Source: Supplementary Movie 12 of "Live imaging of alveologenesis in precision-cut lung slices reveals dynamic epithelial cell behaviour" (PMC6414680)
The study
The authors cut 300 µm slices from agarose-inflated lungs of postnatal C57BL/6 mice, keep them alive in culture and film them for many hours, to watch cells while alveoli, the gas-exchanging air sacs, are forming.

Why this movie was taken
Most of the study's movies label epithelial cells and nuclei; this one labels epithelium and blood capillaries together. EpCAM-FITC antibody marks epithelial cell membranes and PECAM (CD31)-Alexa 647 antibody marks capillary endothelium. The colours are not stated for this file; green is probably EpCAM and red PECAM. No drug treatment is mentioned. Age is not given for this movie; the authors say they used postnatal day 3-4 mice for time-lapse work after their age comparison. Single panel, apparently a 3D view from deconvolved widefield z-stacks (11 planes, 1 µm apart), one stack every 15 min. The printed clock runs from 0:00:00 to 12:30:00 (h:min:s). The printed axes give a field of about 329 by 208 µm.

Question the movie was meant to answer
How are the epithelium and the capillary network arranged relative to each other, and what does each do over time?

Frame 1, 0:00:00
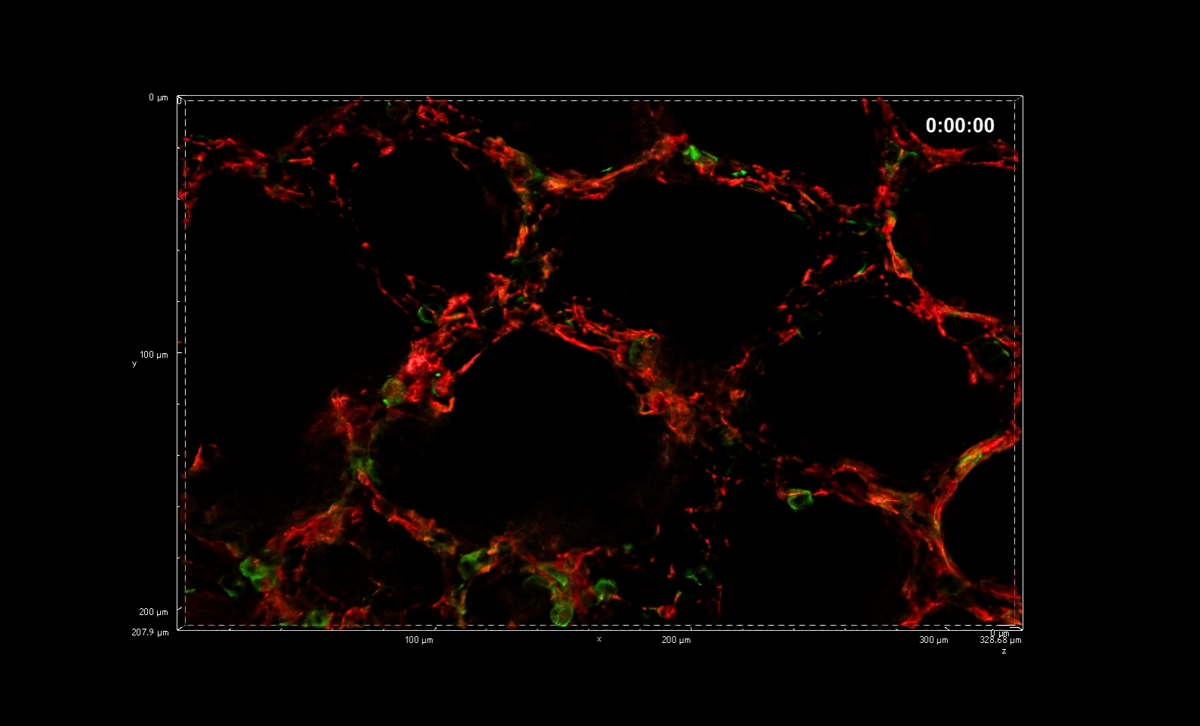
This slice of early postnatal mouse lung has its gas-exchange surface still under construction: large, simple airspaces share walls, or septa. In the classical view, ridges (secondary septa) grow inward to subdivide the airspaces, though later live imaging of mouse slices favours epithelium ballooning outward through mesenchymal rings (PMC11949025). Each septum carries capillaries under an epithelium of thin, spread type 1 cells and compact, surfactant-making type 2 cells. In other work, young septa hold two capillary layers that later remodel into one (PMC7272747). The movie asks whether epithelium and endothelium move together as walls reshape.

At the start, assuming the probable marker assignment, PECAM traces a nearly continuous endothelial meshwork through the thicker septa, with parallel strands in some walls, consistent with a double capillary layer, though overlap in depth could give the same look. A few thin septa, including the one between the left and upper airspaces, carry only a dotted PECAM line. EpCAM is patchier, outlining rounded cells about 10 µm across, singly or in small clusters, many at septal junctions or against capillaries. Their shape and position suggest type 2 cells; type 1 cells carry less EpCAM (PMC5545863) and are thin, so unlabelled wall need not lack epithelium. The airspaces are open, and a short PECAM-rich stub bearing two small EpCAM patches projects into the central one, possibly a septal crest, part of a ring seen in section, or a cut wall edge. One frame cannot show whether anything is growing or migrating.

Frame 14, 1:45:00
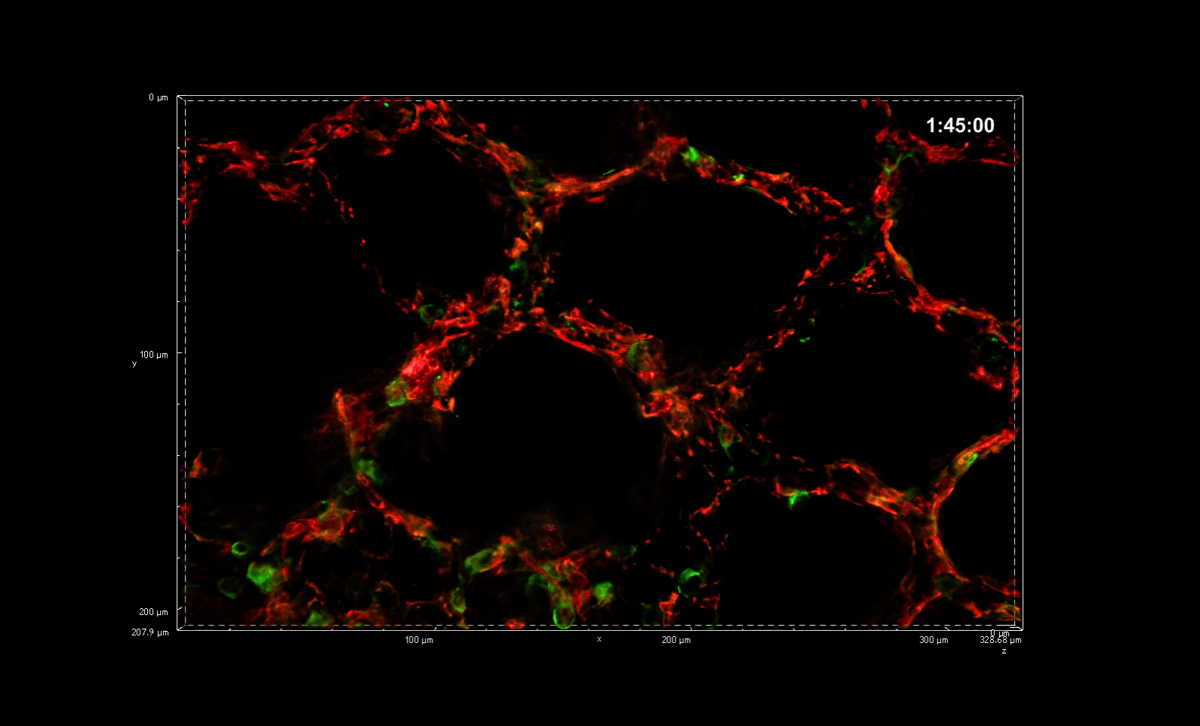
The septal scaffold holds its shape while individual cells adjust within it: the large airspaces and wall junctions stay nearly in place, and most EpCAM-marked cells keep their positions beside the same capillaries. The endothelium is less static in detail. A straight PECAM strand lining the upper-left wall of the central airspace bends, thins and breaks into dots over about an hour. Endothelial cells may be retracting or rearranging their junctions, where PECAM concentrates, but antibody internalisation or the strand leaving the thin imaged volume could look the same. The stub at its end persists without lengthening, so septal ingrowth has no support here yet.

The epithelial cell between the two left PECAM patches begins to change shape: it loses its round outline and by 1:45 shows a faint point toward the lower patch, perhaps the start of spreading. Another EpCAM-outlined cell, beneath the tapering end of the right-hand wall, goes from an open ring to a small, bright, irregular body, mostly in the last half hour, suggesting contraction, a tilt out of plane or perhaps early damage. The lower-left septa change most, with capillary outlines shifting and another EpCAM ring appearing, probably partly from movement in depth.

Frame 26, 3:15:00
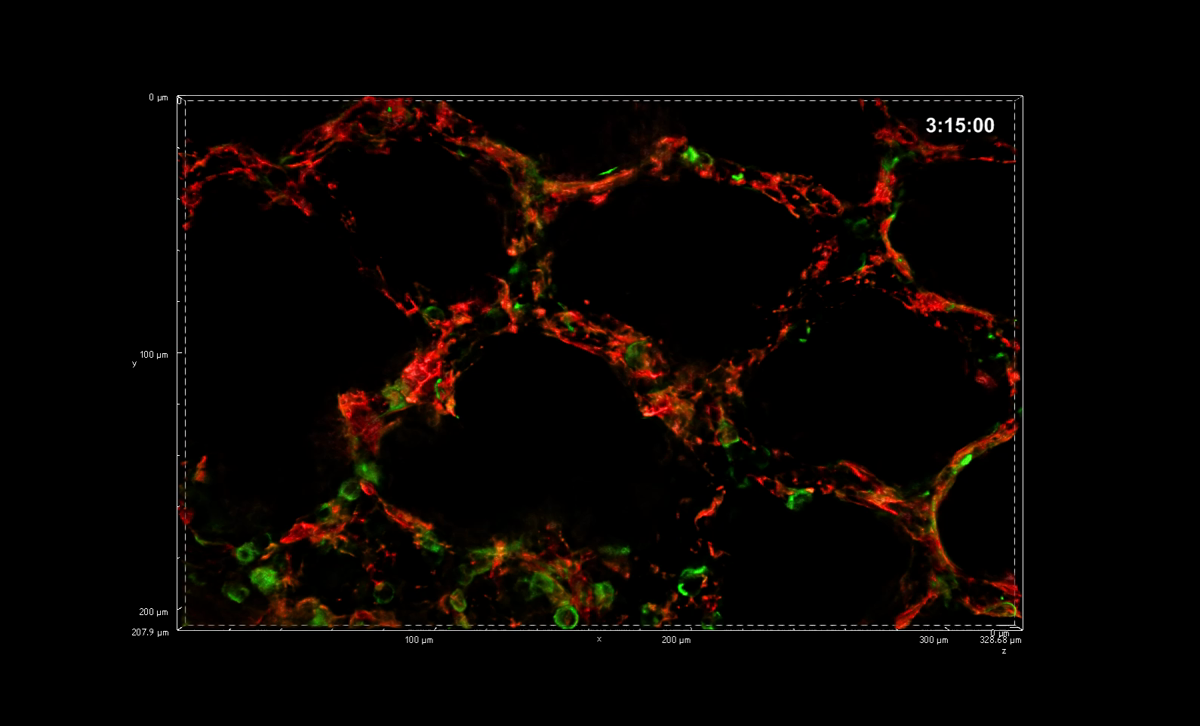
An epithelial cell spreads along the wall while the capillary lining beside it reorganises. The EpCAM cell between the two left PECAM patches, round at the start, is now angular and sends a thin process along the airspace-facing edge toward the lower patch; the process is clear by 2:30 and longer by 3:15. The body stays put, so this looks like extension rather than migration, possibly a type 2-like cell starting to flatten, although edge-on thin epithelium coming into view beside it would look similar.

In the wall between the upper three-way junction and the thick endothelial cluster, the PECAM tangle shrinks from about 2:15 onward, and the dotted strand along the central airspace fades without reconnecting. The neighbouring PECAM patch becomes brighter and sharper-edged. Endothelial cells may be drawing together and redistributing junctions, but tilting of the wall through the thin imaged volume could also produce loss here and gain there. Open PECAM loops emerging near the upper-right junction fit such depth movement, so capillary growth is not shown.

The EpCAM cell beneath the tapering right-hand wall swells back toward a rounded profile by about 2:30, so its condensation was reversible in appearance, weakening the early-damage reading. Another ring becomes clear beside the cell at the left wall junction; a cell rolling or migrating into view is likelier than division. The septa still show no clear ingrowth.

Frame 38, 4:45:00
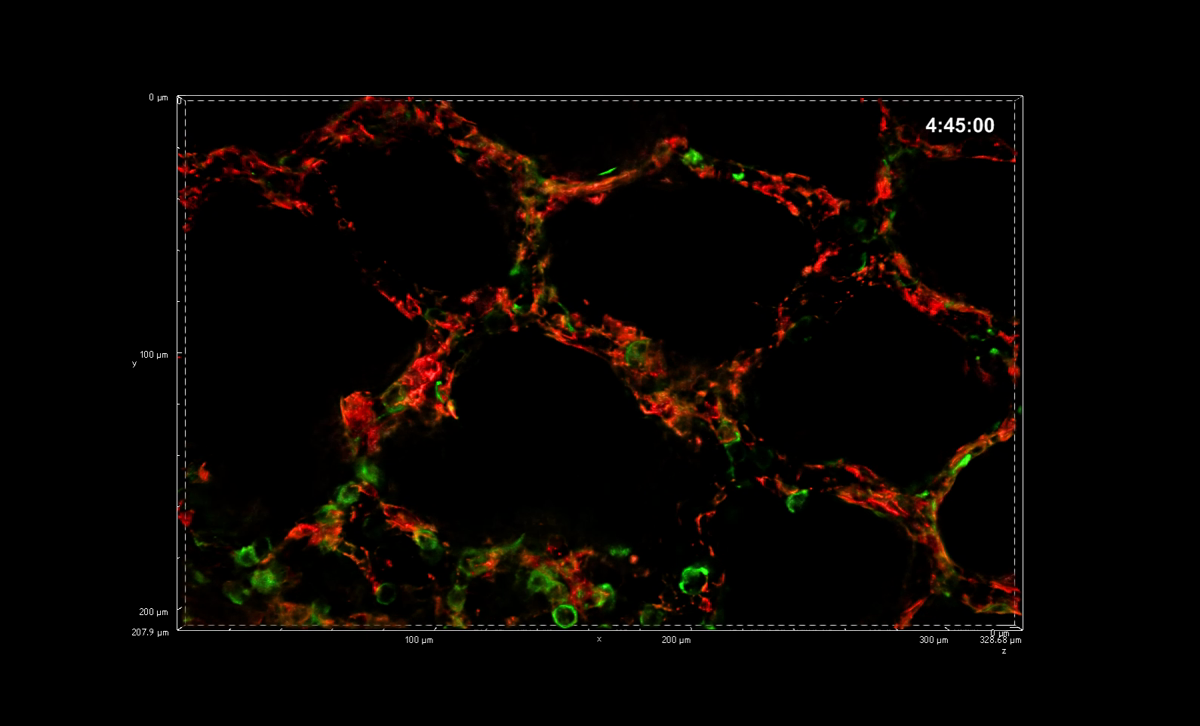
The capillary lining keeps changing in short segments while the septal framework and most EpCAM-marked cells stay put. Below the left wall junction, scattered PECAM dots align into a thin strand by about 4:00, running to an EpCAM ring that hardly moves, and the strand persists to 4:45. Endothelial cells may be extending or restoring junctions along an existing capillary, but a vessel tilting into the thin imaged volume would look the same, so sprouting is not shown. The smooth PECAM-lined curve in the upper-right septum parts in the middle between 3:30 and 4:00, so local gain and loss again occur together without net growth.

The epithelial process between the two left PECAM patches now forms, with its base, a streak of roughly 15-20 µm along the airspace face. It stays bright while the body above it dims from a filled profile to an outline by 4:45. The cell may be flattening into the streak, or the body may be leaving the imaged depth beside a separate thin cell. A second thin EpCAM point sharpens on the lower wall of the central airspace by about 4:00, also hinting at spread epithelium, though it could be a sheet edge coming into view. The EpCAM cell beneath the tapering right-hand wall is a broad crescent rather than a condensed body, further weakening the damage reading. The stub does not lengthen and the airspaces remain undivided.

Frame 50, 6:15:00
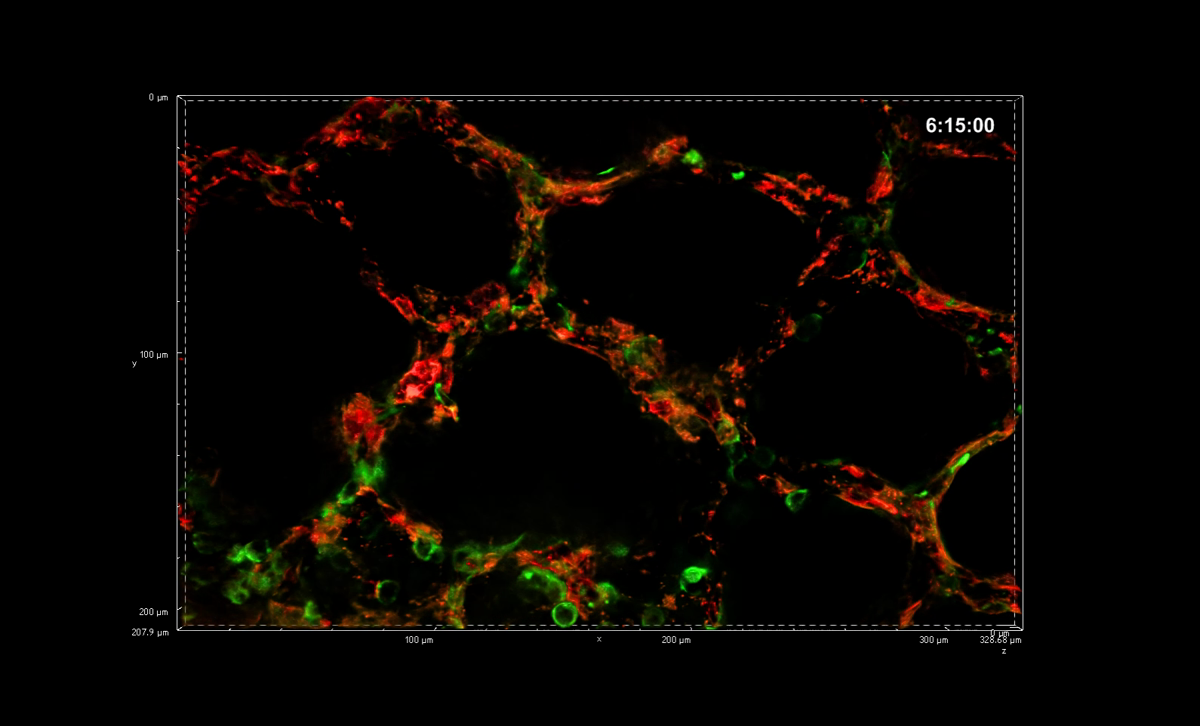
The thin PECAM strand below the left wall junction proves short-lived: it breaks into dots from about 5:15 and is nearly gone by 6:15, while the EpCAM ring at its end stays put. That weakens the idea of a capillary extending there. Endothelial junctions may have come apart, but loss of bound antibody signal or drift out of the thin volume fits too. Above it, the upper dense PECAM patch becomes more compact, with dark spaces framed by bright edges from about 5:30, perhaps capillary loops turning to expose lumens or endothelial cells rearranging.

Epithelial label meanwhile brightens across the field: EpCAM signal is now more than three times its starting level while total PECAM is almost unchanged. Continued antibody binding, or more epithelium entering the imaged depth, is likelier than new cells. Between the two left patches the cell body has largely faded and the airspace-facing streak remains, so the narrow strip was already present beneath the body and need not be a squeezed cell.

Single cells change in opposite ways. The EpCAM cell beneath the tapering right-hand wall is a clear ring again. In the thin septum on the right of the central airspace, a smaller ring appears inside a larger one at 5:15 and condenses into a bright body by 5:45. The ring at the lower end of the septum toward the left airspace disappears by about 5:45, and one beyond the right-hand junction is outlined again after shrinking to specks. Such mixed changes suggest depth movement at least in part. The stub does not lengthen and the airspaces stay undivided.

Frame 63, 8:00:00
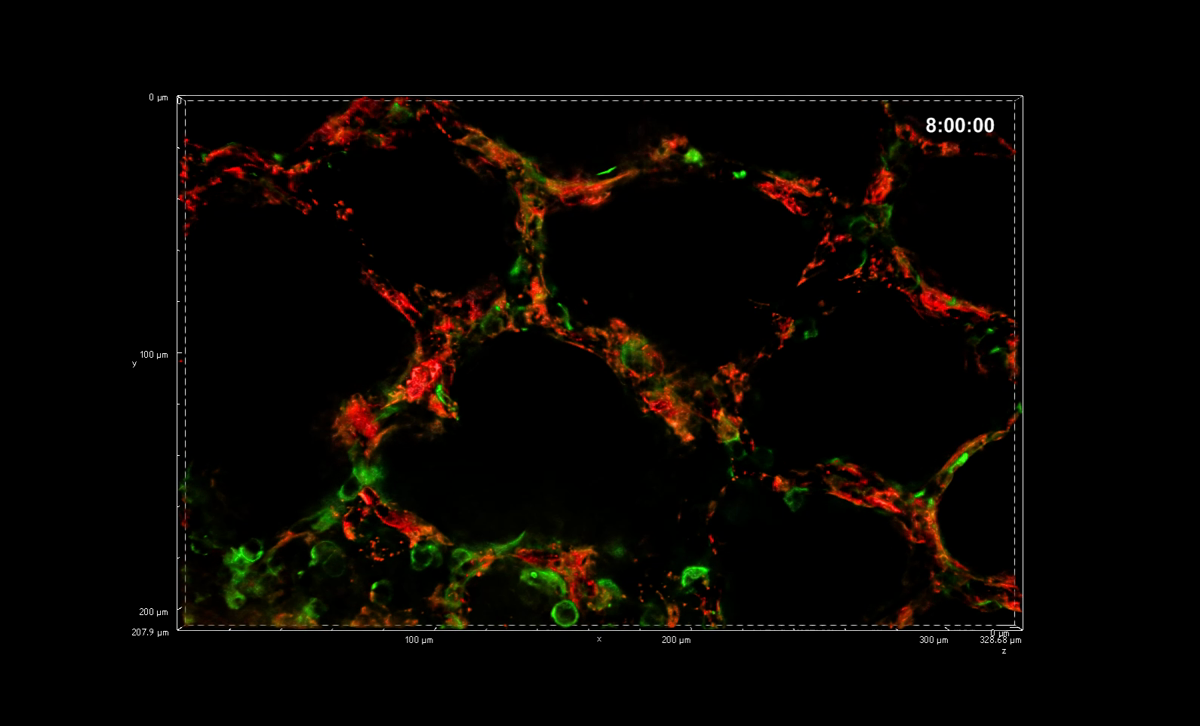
The endothelium reorganises mainly in the lower-left septa, while the wider scaffold and most EpCAM-marked cells hold position. In the wall between the left wall junction and the EpCAM ring beneath the central airspace, the broken PECAM signal fills into a thick, continuous band by about 7:15. PECAM dots then trace an arc beneath it, and by 8:00, with a brighter segment on its left, they partly enclose a dark space roughly 20-25 µm across. That is wide for a capillary lumen, so endothelium surrounding a small airspace or a patch of unlabelled tissue is likelier. Endothelial cells may be restoring junctions there, but PECAM fades from the neighbouring wall as an EpCAM ring sharpens nearby, so this corner is probably shifting in depth.

Epithelium now lines more of the stub: the EpCAM patches along it have joined into a streak of about 14 µm reaching the tip by around 7:00. The tip itself has not advanced, so this fits an epithelial cell flattening along the stub, or label building up on one already there, rather than ingrowth. A dim PECAM-lined strand between the lower dense patch and the stub, already faint by 4:45, is clearest around 7:15-8:00, perhaps a curved wall lying deeper. The overall rise in EpCAM signal levels off. The upper patch's dark spaces partly close, so their opening was temporary. No new septum divides the central airspace.

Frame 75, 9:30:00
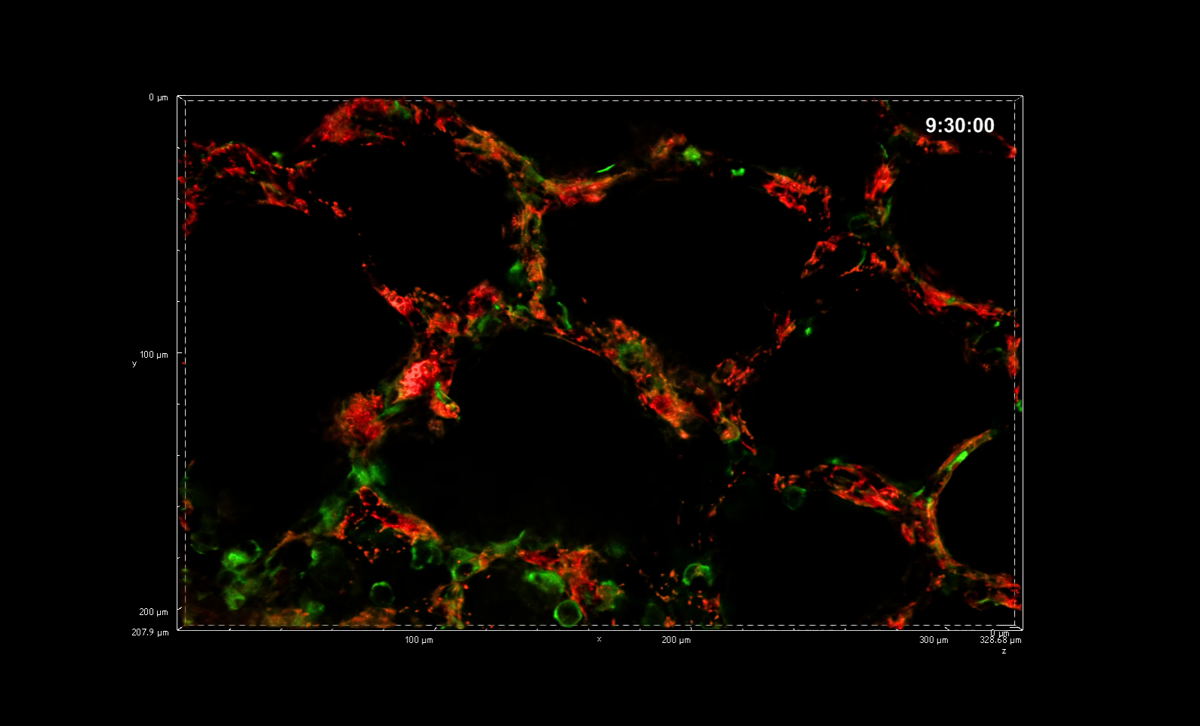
Capillary endothelium in the left septa becomes more compact and its outline clearer, while the epithelial cells beside it mostly stay put. Below the left wall junction, the PECAM band filled in earlier now resolves into bright edges around small dark spaces, first at its upper end by 8:15 and as a short chain by about 9:00. These spaces are closer to capillary-lumen size than the large one beneath, whose dotted border persists without closing. They could be lumens turning into view or gaps between rearranging endothelial cells.

The stub's tip gains PECAM signal beside its EpCAM streak, forming a blunt, two-tissue end, but it does not lengthen. The faint strand joining it to the lower dense patch has largely faded by about 8:45, leaving a dim patch beneath the tip. Compaction or tilting through the thin volume could explain both changes.

The EpCAM cell beneath the tapering right-hand wall remains a ring but dims steadily. The bright body in the thin septum on the right of the central airspace reopens into an arc around a dark space by 8:45, so its condensation was also reversible in appearance. EpCAM signal declines moderately across the field, and PECAM is thinning in the right-hand septa more than the left, which points to regional change or tilt rather than even fading. The airspaces remain undivided.

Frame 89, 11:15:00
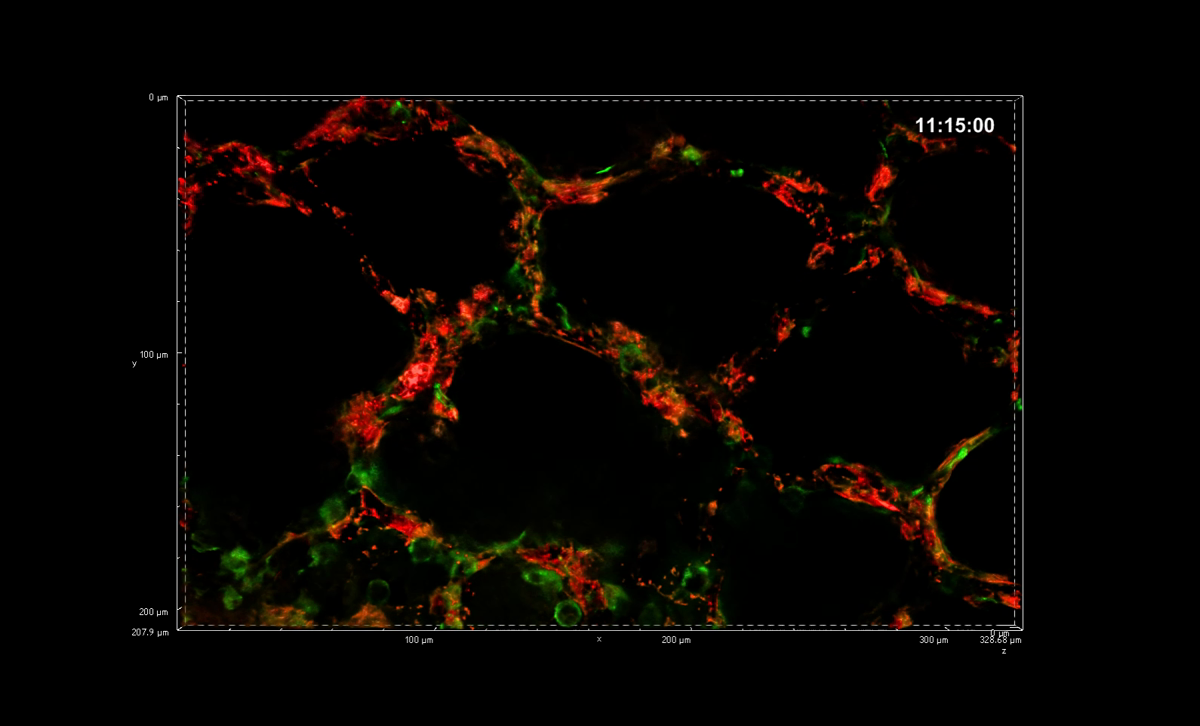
Endothelium along the left-hand walls continues to redistribute. In the thin septum between the left and upper airspaces, the tapered PECAM tip at the lower end becomes beaded by about 10:30 without clearly advancing. At 11:15 a few dots in the opening cut the longest PECAM-free stretch from about 20 to 9 µm. Dots have come and gone along this same line since the start, and the gap has repeatedly varied over that range, so intermittent PECAM signal on a pre-existing septum is far likelier than a capillary sprout crossing open airspace. Tilting or junctional PECAM dispersing and regathering could produce the flicker.

In the adjoining wall, the upper dense patch keeps its small dark spaces but joins PECAM signal above it by about 10:45. The rounded patch nearer the three-way junction fills in by about 10:00, so its opening proves temporary, whether lumen or gap between cells. Below the left wall junction, the dotted border of the large space largely disperses without closing, weakening the idea of endothelium enclosing it.

Beneath the stub's tip, the dim patch opens by 9:45-10:15 into a faint PECAM-bearing ring about 13 µm across around a dark centre. It is probably deeper tissue, perhaps a capillary loop or the mouth of a small airspace, coming partly into view. The stub itself keeps its EpCAM streak and does not lengthen.

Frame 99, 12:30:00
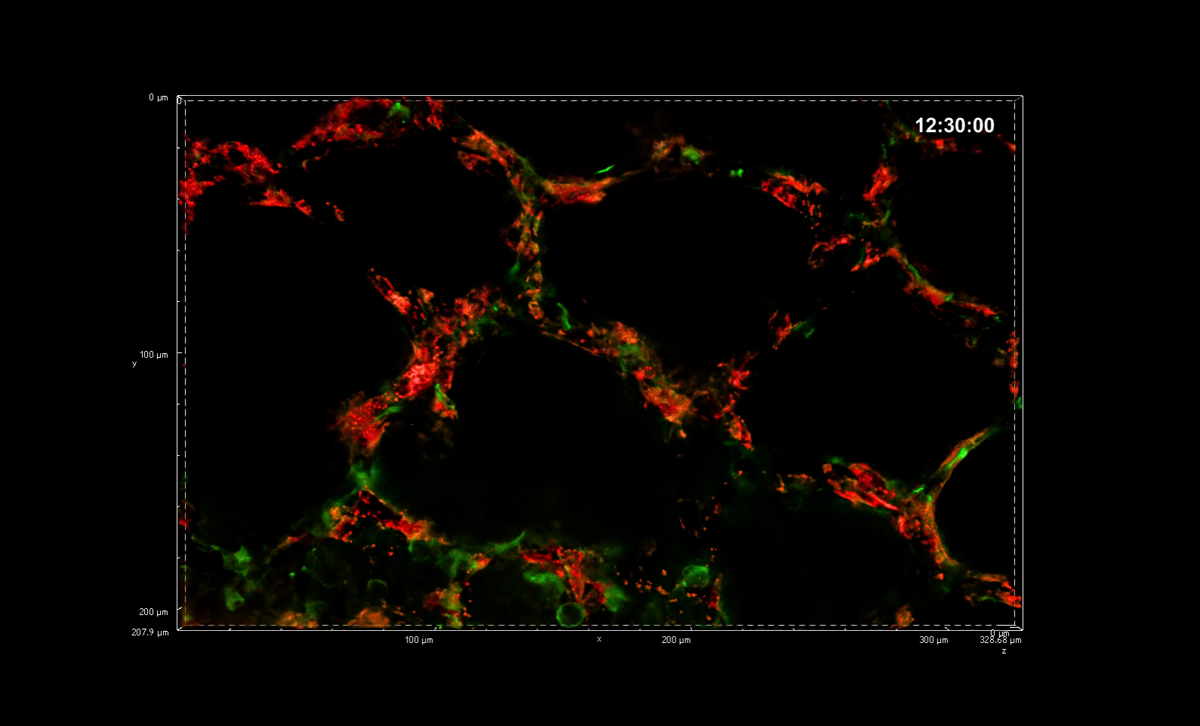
The endothelium shows no lasting bridge in the septum between the left and upper airspaces. The middle dots seen at 11:15 are gone by 11:30, reopening a PECAM-free stretch of about 19 µm, which is 21 µm by 12:30. The lower PECAM tip persists as two short dotted rows that draw closer together by 12:15. Such quick loss, after similar coming and going along the same line, argues against a sprout and fits a septum crossing the edge of the imaged volume, though junctional PECAM may also have dispersed.

Below the left wall junction, the tail of tissue running toward the lower-left EpCAM cells fragments and several of those rings dim, while nearby PECAM dots gather into a patch, again probably partly a depth shift. The EpCAM cell beneath the tapering right-hand wall fades to a trace, whereas the one in the thin septum on the right of the central airspace fills in again. The faint ring beneath the stub remains, loosely outlined.

Over 12.5 hours, then, many epithelial cells hold their places, one extends a thin process between 1:45 and about 3:45, and a few rings disappear or dim. PECAM rearranges repeatedly in short segments; its area falls by about a quarter in the right half of the field but hardly in the left. The stub never lengthens and the central airspace remains undivided, so this field shows local remodelling without clear septation.

